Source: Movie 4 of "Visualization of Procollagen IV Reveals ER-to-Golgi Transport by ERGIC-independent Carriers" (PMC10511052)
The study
The authors tag the collagen IV α1 chain with a cysteine-free green fluorescent protein (cfSGFP2-col4a1), express it in live human HT-1080 sarcoma cells, add ascorbic acid to start export from the ER, and test which factors the transport needs by knockdown.

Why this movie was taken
Movies 4-6 follow the step from Golgi to cell surface in cells given control vector, shSar1 or shSLY1/SCFD1. By listing order this one should be the control vector. Green is cfSGFP2-col4a1. The red channel is not explained for this movie; elsewhere the paper uses PDI-mCherry as a red ER marker. Single panel, confocal with wide-open pinhole (7 Airy units), one frame every 4 s. The printed clock runs from 01:25:00 to 01:33:00, probably h:min:s after ascorbic acid. Scale bar 20 µm. A red arrow, unexplained, appears in the first frame.

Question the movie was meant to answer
Where is the tagged procollagen in the cell, and how, if at all, do the green structures move between the cell interior and the periphery?

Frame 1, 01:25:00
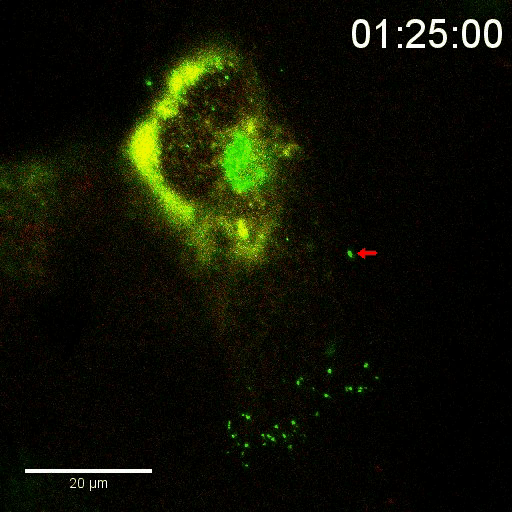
This HT-1080 cell is caught in mid-export, with tagged procollagen IV in both the ER and a Golgi-like compartment. Collagen IV chains assemble into trimers in the ER, where prolyl hydroxylases need ascorbate to stabilise the triple helix. Adding ascorbate therefore lets a stalled pool leave through COPII-dependent exit sites, which need Sar1 and probably SLY1-assisted membrane fusion, toward the Golgi. Carriers then normally run along microtubules to the plasma membrane and secrete their cargo. This movie, probably the control, tests that last leg.

About 85 minutes after ascorbate, if the clock counts from its addition, much procollagen remains in a thick crescent around the dark nucleus. There cfSGFP2-col4a1 overlaps the second marker, probably PDI-mCherry, as expected for ER. Beside the nucleus, a compact mass 7–9 µm across is rich in cfSGFP2-col4a1 but poor in that marker, so it is most likely Golgi holding cargo that has left the ER.

Small procollagen puncta without evident ER marker cluster roughly 35–45 µm from the Golgi, probably in a thin, unlabelled extension of this cell. The arrowed punctum lies between the two, about 20 µm out, where a carrier in transit would be. One frame cannot show direction, nor separate carriers from endosomes or collagen already deposited outside.

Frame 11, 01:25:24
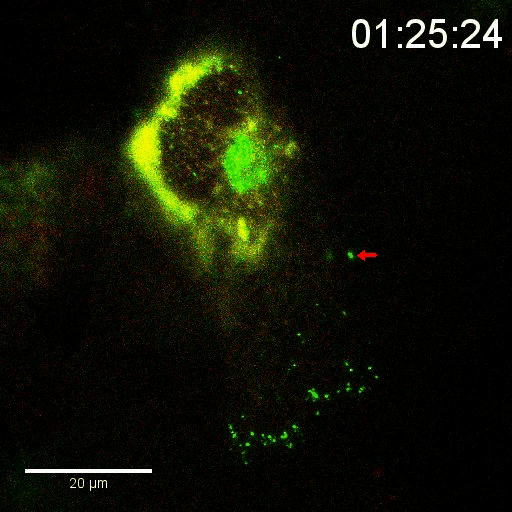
The cell is already sending procollagen outward over these 24 s, while its slow pools hold still. One small carrier just beyond the cell body, about 14 µm from the Golgi, can probably be followed in steps to about 25 µm: it covers 9 µm in the first 12 s, then nearly stops by 01:25:20. A second apparently goes from about 21 to 29 µm between 01:25:12 and 01:25:24, and a third, blurred one from about 15 to 20 µm in the last 8 s. Speeds of 0.6–0.8 µm/s, persistence of direction and pausing suit kinesin-driven carriers on microtubules. Identities between frames are inferred, however, and neither budding nor arrival is seen.

The ER crescent and Golgi-like mass look unchanged, so any export is too small to alter them visibly. The arrowed punctum shifts only about 0.3 µm, so my "in transit" reading is weakened: it is paused, tethered or perhaps already outside.

The peripheral cluster largely persists. One brighter clump forms as at least one neighbour slides about 3 µm into it, perhaps where carriers gather before fusing.

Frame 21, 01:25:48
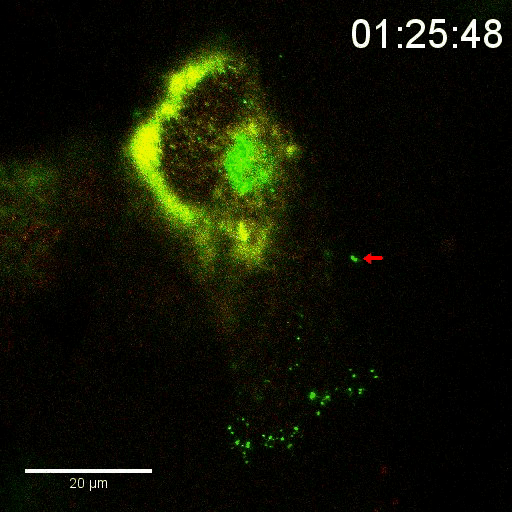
The cell now brings two of these procollagen carriers to the edge of its peripheral cluster. The one last seen about 29 µm from the Golgi reaches about 35 µm by 01:25:32, near 0.8 µm/s, and merges with the puncta there. The slower one, which had paused near 25 µm, moves on to about 33 µm by 01:25:44 and then stops. A new carrier appears just beyond the cell body at 01:25:28, about 15 µm out, and is at about 25 µm by 01:25:44, averaging 0.6 µm/s. Runs, pauses and a stop near the periphery suit kinesin-driven transport on microtubules; diffusion would rarely go so far in one direction. Each identity is still inferred across 4 s gaps, and budding from the Golgi is not seen.

The arrowed punctum, now resolved as a pair, creeps about 0.8 µm outward. That argues mildly against fixed extracellular collagen and suggests a tethered or slow carrier. The peripheral cluster mostly holds its pattern, consistent with docked carriers or deposited collagen, while the ER and Golgi pools remain visibly undepleted.

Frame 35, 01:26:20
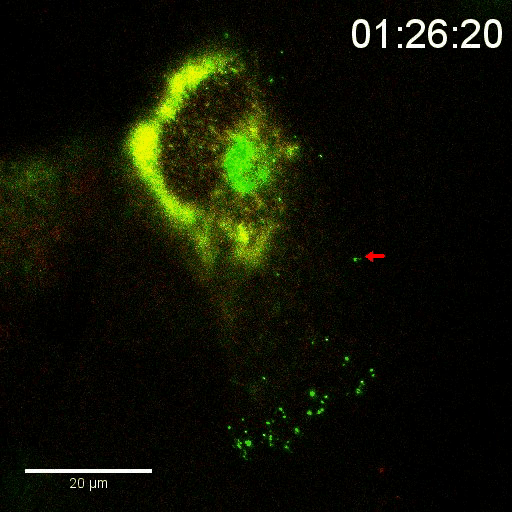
The cell completes another long outward run: one procollagen carrier apparently crosses most of the gap to the periphery. It starts as a blurred punctum about 20 µm from the Golgi, pauses briefly around 01:26:00, then moves on and sharpens. By the end it sits about 35 µm out, at the edge of the peripheral cluster. If this is one object throughout, it covers 15–17 µm in 32 s, about 0.5 µm/s overall and near 1 µm/s in its fastest step. The carrier that had reached about 25 µm in the last interval probably goes on to about 30 µm by 01:26:00 and then stays there. Repeated runs ending in a halt strengthen the outward-flow reading, although Golgi budding and fusion at the surface remain unseen.

The arrowed pair loses one member between 01:26:08 and 01:26:12 and with it about half its signal; the other stays sharp and almost still. Release, departure or defocus could each remove one partner. Other puncta appear beyond the Golgi-side margin of the cell body, so traffic probably does not serve one extension alone. The ER and Golgi pools show no visible depletion, as expected if each carrier removes little cargo.

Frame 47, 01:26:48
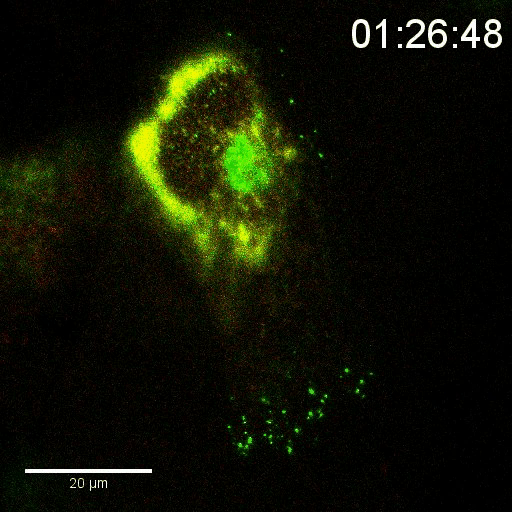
The cell now gives its first good sign of secretion, probably by fusion of the surviving arrowed procollagen carrier with the plasma membrane. After creeping slowly for over a minute, this carrier is sharp at 01:26:20, becomes a faint, spread-out haze 4 s later with about the same total signal, and is gone by 01:26:28. Cargo released through a fusion pore would disperse like this. A drop out of focus could look similar, though neighbouring puncta stay sharp. My "tethered" reading therefore sharpens to a carrier probably docked before fusion, and collagen already deposited outside becomes less likely.

The long-run carrier apparently advances another 2 µm early in the interval, then stays put about 36 µm from the Golgi, consistent with capture near the cell edge. The rest of the peripheral cluster mostly persists, so many carriers may wait there.

On the Golgi side, one punctum travels about 4–5 µm along the margin rather than outward, so not all traffic is radial. The ER and Golgi pools remain visibly unchanged.

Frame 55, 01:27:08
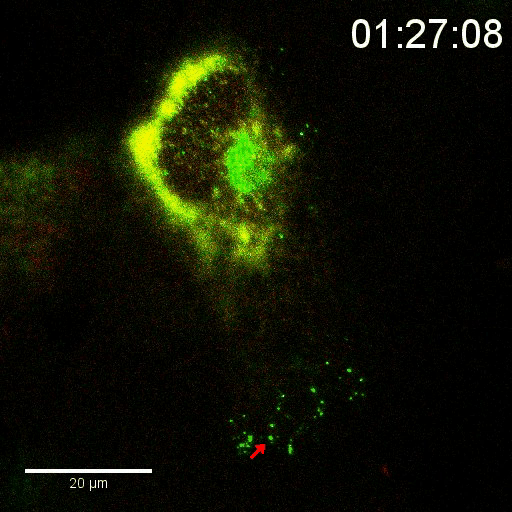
The Golgi-like compartment now gives the best hint so far that it feeds the outward traffic: two procollagen carriers apparently leave its side in tandem. The trailing one lies at the Golgi margin at 01:26:56 and is about 2.5 µm farther out by 01:27:04. The leading one starts about 3 µm ahead and reaches the edge of the cell body, about 13 µm from the Golgi, by 01:27:08. It averages 0.4 µm/s and is fastest in its last step, near 0.8 µm/s, as kinesin on a microtubule could drive. Both are already separate when first seen, so budding itself is not resolved.

A new arrow marks a different, peripheral punctum, already present at 01:26:48 and almost stationary since, which suits a docked carrier. It shows no dispersal yet. A sharp punctum about 4 µm away is lost, leaving only a faint streak: possibly fusion, or movement out of focus.

The earlier long-run carrier apparently stays captured near 37 µm. Another punctum slides about 5 µm along the Golgi-side margin. The ER and Golgi pools remain undepleted.

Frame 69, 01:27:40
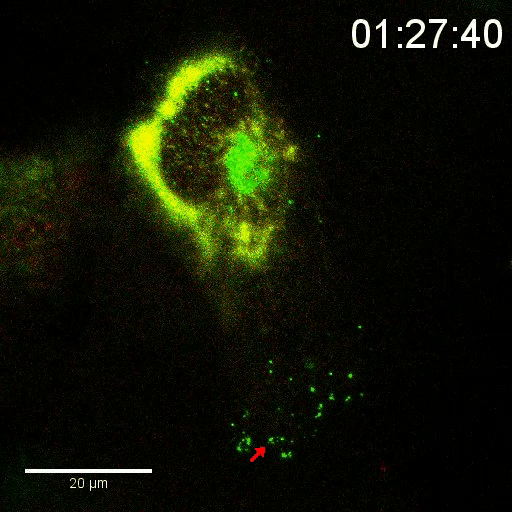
The cell delivers more procollagen to its periphery in one long, followable run. The carrier at the cell-body edge is lost by 01:27:12, and a punctum lies about 22 µm from the Golgi at 01:27:16; if they are the same, it covered 9 µm in 8 s. From there it can probably be followed in every frame to about 31 µm at 01:27:32, averaging 0.5–0.6 µm/s, a speed suited to kinesin. A second carrier then travels close beside it, and one of the two is about 36 µm out by 01:27:40.

Several puncta now sit on the inner side of the peripheral cluster, including one about 32 µm out that stays put from 01:27:32. Arrivals probably pause there, though refocusing could add some.

Not all movement is outward. On the Golgi side, a carrier seen 11 µm out at 01:27:20 drifts back to about 10 µm, so some carriers return or switch direction. The newly arrowed carrier and the long-run carrier move little and do not disperse, so docking, if that is what this is, can last over 30 s without fusion. The ER and Golgi pools show no clear depletion.

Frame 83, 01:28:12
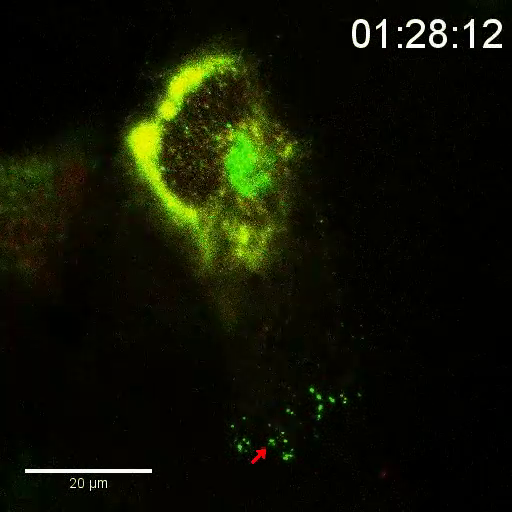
The cell lands several procollagen carriers at its periphery while the approach behind them empties. The carrier that ended its run near 36 µm reaches about 39 µm by 01:27:48 and joins a punctum there. A blurred one near 34 µm sharpens, moves about 4–5 µm outward by 01:28:00, then stops. A third goes from about 37 to 40 µm by 01:27:56. Such abrupt halts are expected if motor-driven carriers are captured near the membrane. The long-run carrier also creeps 2–3 µm outward to join its neighbours, so its capture was not fully rigid.

Other puncta on the inner side of the cluster are lost by 01:27:52, including the one that had paused about 32 µm out. Supply does not stop outright: a faint carrier leaves the cell-body edge and moves from about 17 to 22 µm between 01:27:48 and 01:27:56 before it is lost. The recording keeps less faint detail from about 01:27:44, so dim carriers, or the haze of a fusion, could now be missed.

Beside the Golgi, the carrier that was drifting inward continues back to its margin and stays there. The arrowed carrier persists almost motionless for over a minute, suggesting prolonged docking. The ER and Golgi pools remain visibly undepleted.

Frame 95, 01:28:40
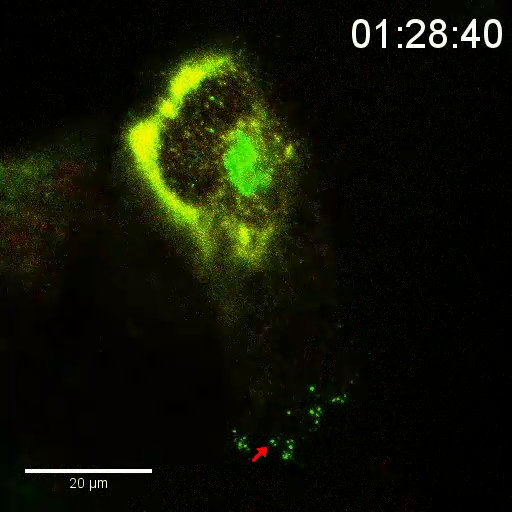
The cell now holds most distant procollagen carriers at its periphery, with little fresh supply, and that peripheral pool is shrinking. The approach stays nearly empty, and no punctum can be followed across it, while sharp puncta at the periphery have gone from about 30 in the first two minutes to about 20. Secretion outpacing arrival would do this; so would a slow loss of focus in the thin extension.

The newly arrowed carrier has barely moved for almost two minutes and shows no dispersing haze, so any docking is long-lived. Its neighbours still shift by 1–2 µm, several regrouping slightly outward, which suggests loose tethering near the membrane rather than collagen fixed in matrix.

Traffic continues around the nucleus. A punctum at the nuclear-side margin of the Golgi apparently travels about 5 µm over or under the nucleus, away from the peripheral cluster. It makes one step near 0.7 µm/s, then slows to roughly 0.1 µm/s. If this is one object, it suits a motor-driven run followed by restrained movement.

Another faint punctum sits just outside the ER crescent for about 16 s, then is lost; fusion cannot be told from defocus. The ER and Golgi pools remain undepleted.

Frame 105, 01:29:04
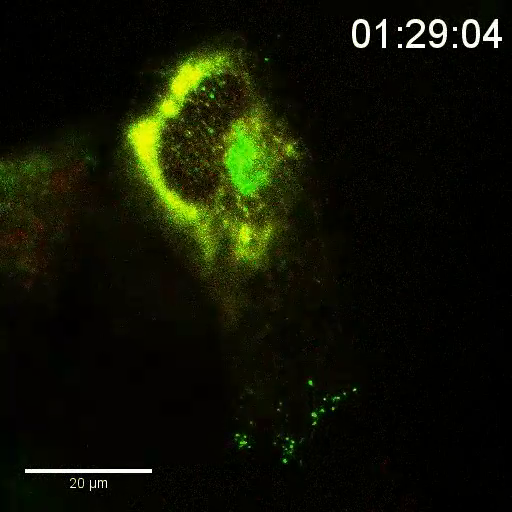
The cell may now have released its second arrowed procollagen carrier. After almost two minutes nearly motionless, it is still bright at 01:28:56, but 4 s later only about a third of its signal is left, as faint specks, while nearby puncta stay sharp. Exocytosis after long docking fits, yet no clear spreading haze is seen, and faint haze might not be recorded here. Movement or local defocus remains possible, and this case is weaker than the first.

The remaining peripheral carriers still rearrange: those nearest one corner spread into a file reaching about 40 µm from the Golgi, while one shifts about 1 µm back inward. Such mixed movement suits loose capture near the membrane.

Beyond the cell body on the side opposite this cluster, a punctum appears at 01:28:56, then drifts just over 1 µm outward in 8 s. This supports export toward other cell edges too, although its route from the Golgi is unseen. Over or under the nucleus, a second punctum appears beside an existing one and separates to nearly 2 µm, by splitting or by passing close. The ER and Golgi pools remain undepleted.

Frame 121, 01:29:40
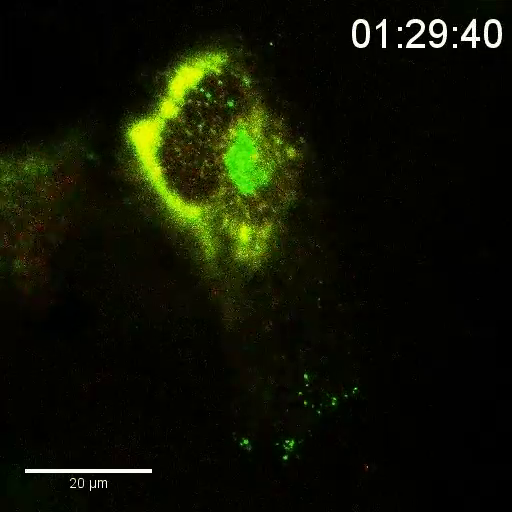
The cell loses procollagen carriers from part of its periphery while moving others near the Golgi. One group, about 44 µm from the Golgi, dwindles from several puncta to one or two, mostly by 01:29:16, while its neighbouring group persists. Local secretion would do this, but merging or slipping out of focus would too, and no spreading haze is seen. The file near the corner loosens, with some puncta ending 1–2 µm nearer the cell body, so these carriers are still mobile, unlike collagen fixed in matrix.

On the opposite side, the isolated carrier moves another 2.5 µm outward, about 0.15 µm/s at first and then much slower, as expected for capture near an edge.

At the nuclear side of the Golgi, a punctum near the margin at 01:29:20 is probably the one lying 2 µm away over or under the nucleus by 01:29:28, after which it nearly stops. This repeats the earlier short run there, although budding is unresolved. The ER and Golgi pools remain undepleted.

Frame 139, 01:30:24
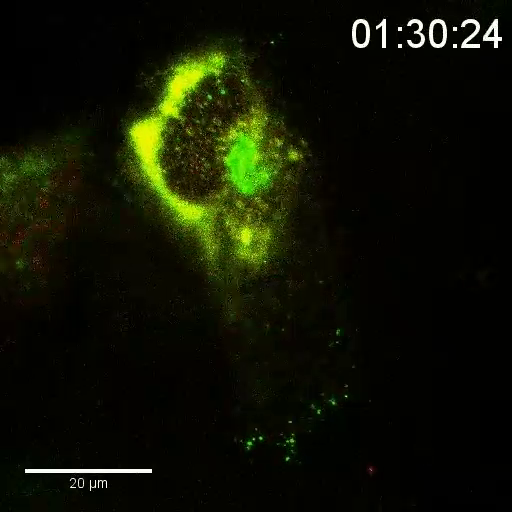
The cell resumes supplying procollagen carriers to its periphery while those already there rearrange. One new carrier can probably be followed along the emptied approach: it leaves the cell-body edge about 19 µm from the Golgi at 01:29:48, reaches about 25 µm by 01:29:56 and perhaps 27 µm by 01:30:00, near 0.7 µm/s, as kinesin could drive. It is then lost. A small group collects about 31–32 µm out by 01:30:24, its route untraced. Meanwhile the inner puncta of the peripheral cluster are lost from their positions by 01:29:48, leaving a looser file along what is probably the cell edge.

The group about 44 µm out, which had dwindled, gains at least one newcomer: a carrier moves about 3 µm outward into it between 01:29:48 and 01:29:56 and then holds still. Its earlier loss could therefore have been genuine secretion followed by refilling, though no spreading haze marks fusion.

On the opposite side, the isolated carrier stays put and a faint second one appears nearly 2 µm beyond it, suggesting a shared docking region. Over or under the nucleus, one punctum drifts only about 0.05 µm/s. The Golgi reshapes slightly, without clear depletion of either pool.

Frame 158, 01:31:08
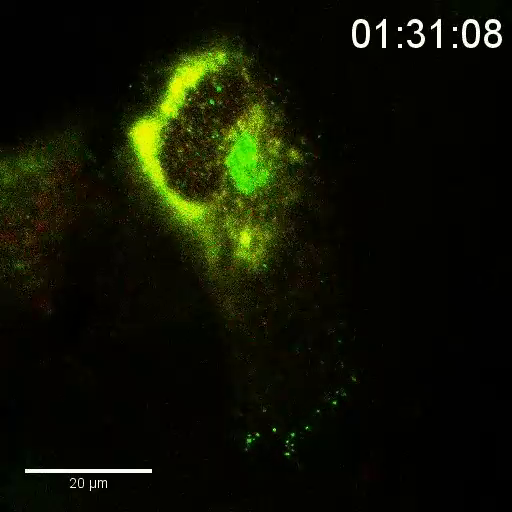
The cell exports procollagen in several directions at once. From the ER-crescent margin, a faint carrier just outside the crescent at 01:30:28 moves away from the cell body through 01:30:44, covering about 4 µm at 0.2–0.3 µm/s, slow but directed as motor transport can be. It then apparently halts and stays faintly visible, while a second punctum nearly 4 µm farther out holds still until about 01:31:00 and fades. Beyond the nuclear end of the cell body, another carrier moves 2–3 µm from 01:30:40 to 01:30:48, then stops and persists, probably near that edge.

In the long extension, one carrier advances from about 23 µm from the Golgi at 01:30:44 to 29 µm at 01:31:04, about 0.3 µm/s, then is lost. The group that had gathered about 31 µm out creeps to about 34 µm by 01:30:44; one member steps from about 35 to 38 µm at 01:31:04 and joins carriers spaced along a probable edge, as expected if the group feeds docking sites.

The pair I called a shared docking region is gone, without visible haze, so its docking was brief or unproven. The ER and Golgi pools remain undepleted.

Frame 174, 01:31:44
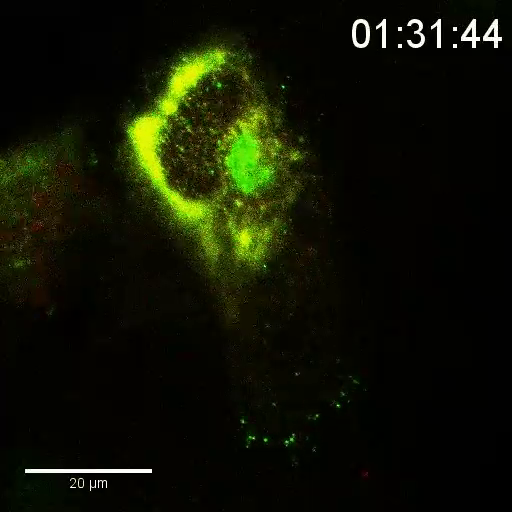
The cell mainly rearranges the procollagen carriers it already holds at its periphery, with little visible new supply. At the far tip of the extension, one carrier moves nearly 2 µm outward between 01:31:20 and 01:31:28, then holds still, as capture beneath the membrane would look. The outermost punctum beside it is lost between 01:31:20 and 01:31:24, leaving a tighter clump; merging, secretion or defocus could explain that, and no haze marks fusion.

Beyond the nuclear region, one carrier holds still until about 01:31:40 and is then lost. A different one slides about 2.5 µm along the probable cell edge between 01:31:32 and 01:31:40, then stops. Such run-and-stop behaviour suits carriers handed from microtubules to a cortical tether, better than collagen fixed in matrix. Another stays fixed at the cell-body border facing the extension, so some carriers stall before the long run.

Outside the ER crescent, a punctum holds still from about 01:31:32 and slowly brightens. Over or under the nucleus, one of two puncta is lost by 01:31:24; another appears about 4 µm away by 01:31:32, possibly the same carrier. The Golgi and ER pools remain undepleted.

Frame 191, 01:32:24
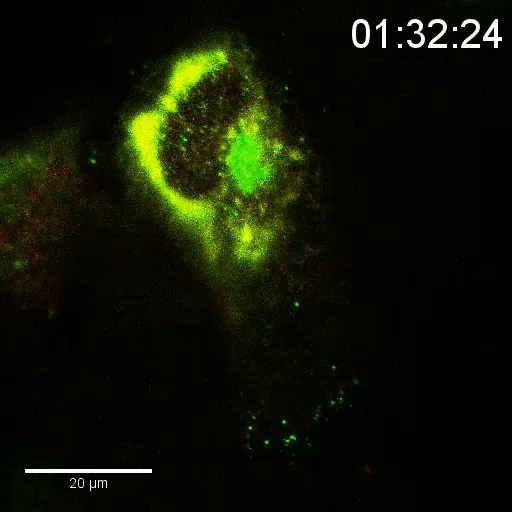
The cell apparently releases a stalled procollagen carrier back into outward transport. The punctum I noted as fixed at the cell-body border stays put through 01:32:04 and is lost by 01:32:08. A sharp punctum then lies about 8 µm farther out, roughly 24 µm from the Golgi, at 01:32:24. If they are the same object, it averaged about 0.4–0.5 µm/s, as expected if a motor re-engages a microtubule after a pause. The path between is not seen, so a different carrier entering focus remains possible.

Near the tip of the extension, puncta appear on the inner side of the cluster around 01:32:08. One apparently moves about 3 µm outward by 01:32:20, then stops, which suits capture near the edge. Two carriers farther out barely move throughout, so long docking persists without haze or other sign of fusion.

Beyond the ER crescent, the stationary punctum grows about 1.7-fold brighter at its peak without moving. It could be gaining cargo from arriving carriers or simply coming into focus. Over or under the nucleus, a lingering punctum is lost after 01:32:04. The Golgi's outline becomes more compact, but neither it nor the ER is visibly depleted.

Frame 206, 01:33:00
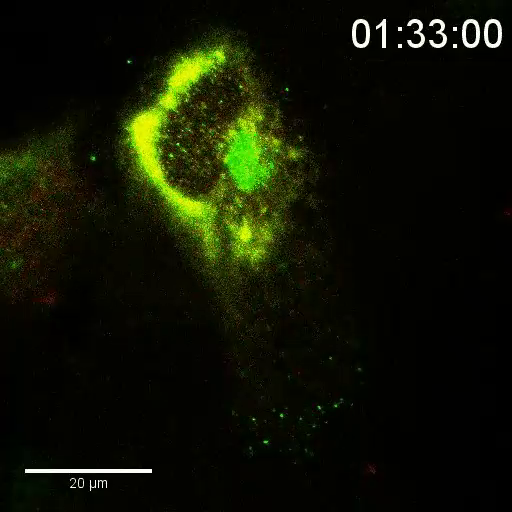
The cell keeps moving procollagen outward to the end, on more than one side, but holds far less of it at its periphery. The carrier I thought had restarted from the cell-body border was still travelling: it advances nearly 2 µm farther toward the periphery in 4 s, about 0.4–0.5 µm/s, then is lost by 01:32:36. This supports motor-driven movement, but neither its arrival nor its fusion is seen.

In the extension, carriers form a loose file along the probable edge. One at the tip stays fixed while another ends about 1 µm nearer the cell body; the bright pair between them is lost without clear haze, so secretion is unproven. Beyond the ER crescent, a punctum appears by 01:32:36 and stays put for over 20 s, as a docked carrier might, and the older one there stays fixed and bright.

Over eight minutes, sharp puncta at the periphery fall from about 30 to about 10, and those left are dimmer. Secretion faster than supply would do this. A focal shift is a real alternative, because both markers brighten over the nucleus meanwhile. The Golgi-like mass stays constant, so it exports only a small fraction at a time or is refilled. The ER dims about 12% in both markers, more like bleaching or focus than export.

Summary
This HT-1080 cell holds tagged procollagen IV in three places: an ER crescent around the nucleus, a compact Golgi-like mass poor in the second marker (probably an ER marker), and small, mobile puncta, many waiting near what is probably the edge of a thin extension. In other work on HT-1080 cells, SAR1 and SLY1 are needed for procollagen IV to leave the ER (PMC11930776), and kinesin KIF5B speeds post-Golgi carriers of another collagen in HeLa cells (PMC6605799). Here, repeated outward runs at about 0.3–1 µm/s fit that last leg (01:25:00–01:26:24, 01:26:56–01:27:48, 01:29:48–01:30:00, 01:30:44–01:31:04). Traffic along the extension is dense at first, sparse from about 01:28:12 to 01:29:44, then partly resumes, although faint carriers are less well recorded after 01:27:44. The first arrowed pair loses one member by 01:26:12; the other spreads into haze and vanishes at 01:26:20–01:26:28, probably by fusion. The second arrowed carrier is mostly lost by 01:29:00 without clear haze. The Golgi signal stays constant, while sharp peripheral puncta fall from about 30 to about 10 by 01:33:00, through secretion, a focal shift, or both.

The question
The movie answers this in large part. The location is clear throughout: perinuclear ER, Golgi-like mass, and puncta around the cell body and about 35–48 µm away. Movement toward the extension is mainly outward, in runs broken by pauses. The best inferred runs go from about 14 to 33 µm in 44 s (from 01:25:00), 20 to 36 µm in about 36 s (to 01:26:24), and 22 to about 36 µm in 24 s (to 01:27:40). A pair of carriers apparently leaves the Golgi side in tandem at 01:26:56–01:27:08. Other puncta slide sideways, creep or stall, and a few go inward: one returns about 4 µm to the Golgi margin (01:27:20–01:27:52), and a peripheral one backs up about 2 µm (01:28:40–01:29:24). With 4 s sampling, identities between frames are inferred, and no single carrier is followed from Golgi budding to fusion. Secretion rests mainly on one dispersal. Outward transport is therefore well supported, but complete delivery is not shown, and endosomal traffic cannot be excluded.

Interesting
1. Carriers wait far longer than they run. The second arrowed carrier stayed almost still for about two minutes, then was lost within 4 s, and the arrows in this movie are removed just as their puncta go. In a companion movie, by listing the SLY1 knockdown, arrowed puncta also hold still and then vanish, so this last step may not need SLY1. Tethering or fusion, rather than transport, may limit secretion. Moderately sure. TIRF imaging with a pH-sensitive tag, plus exocyst or SNARE knockdown, would test this.

2. The peripheral pool shrinks about threefold in eight minutes while the Golgi does not. If real, the cell secretes waiting carriers faster than it replaces them. But signal of both markers rises over the nucleus at the same time, as a rising focal plane would produce, so confidence is low. Fast z-stacks, with a membrane marker and an assay for surface collagen, would separate secretion from defocus.

3. Most distant carriers gather in one extension, often in files, although other edges receive some. In HeLa cells, post-Golgi cargo including collagen X is released at hotspots beside focal adhesions (PMC6605799), so these files may mark such sites. Moderately sure of the bias, unsure of the cause. Imaging microtubules, membrane and paxillin together, then depolymerising microtubules with nocodazole, would test it.

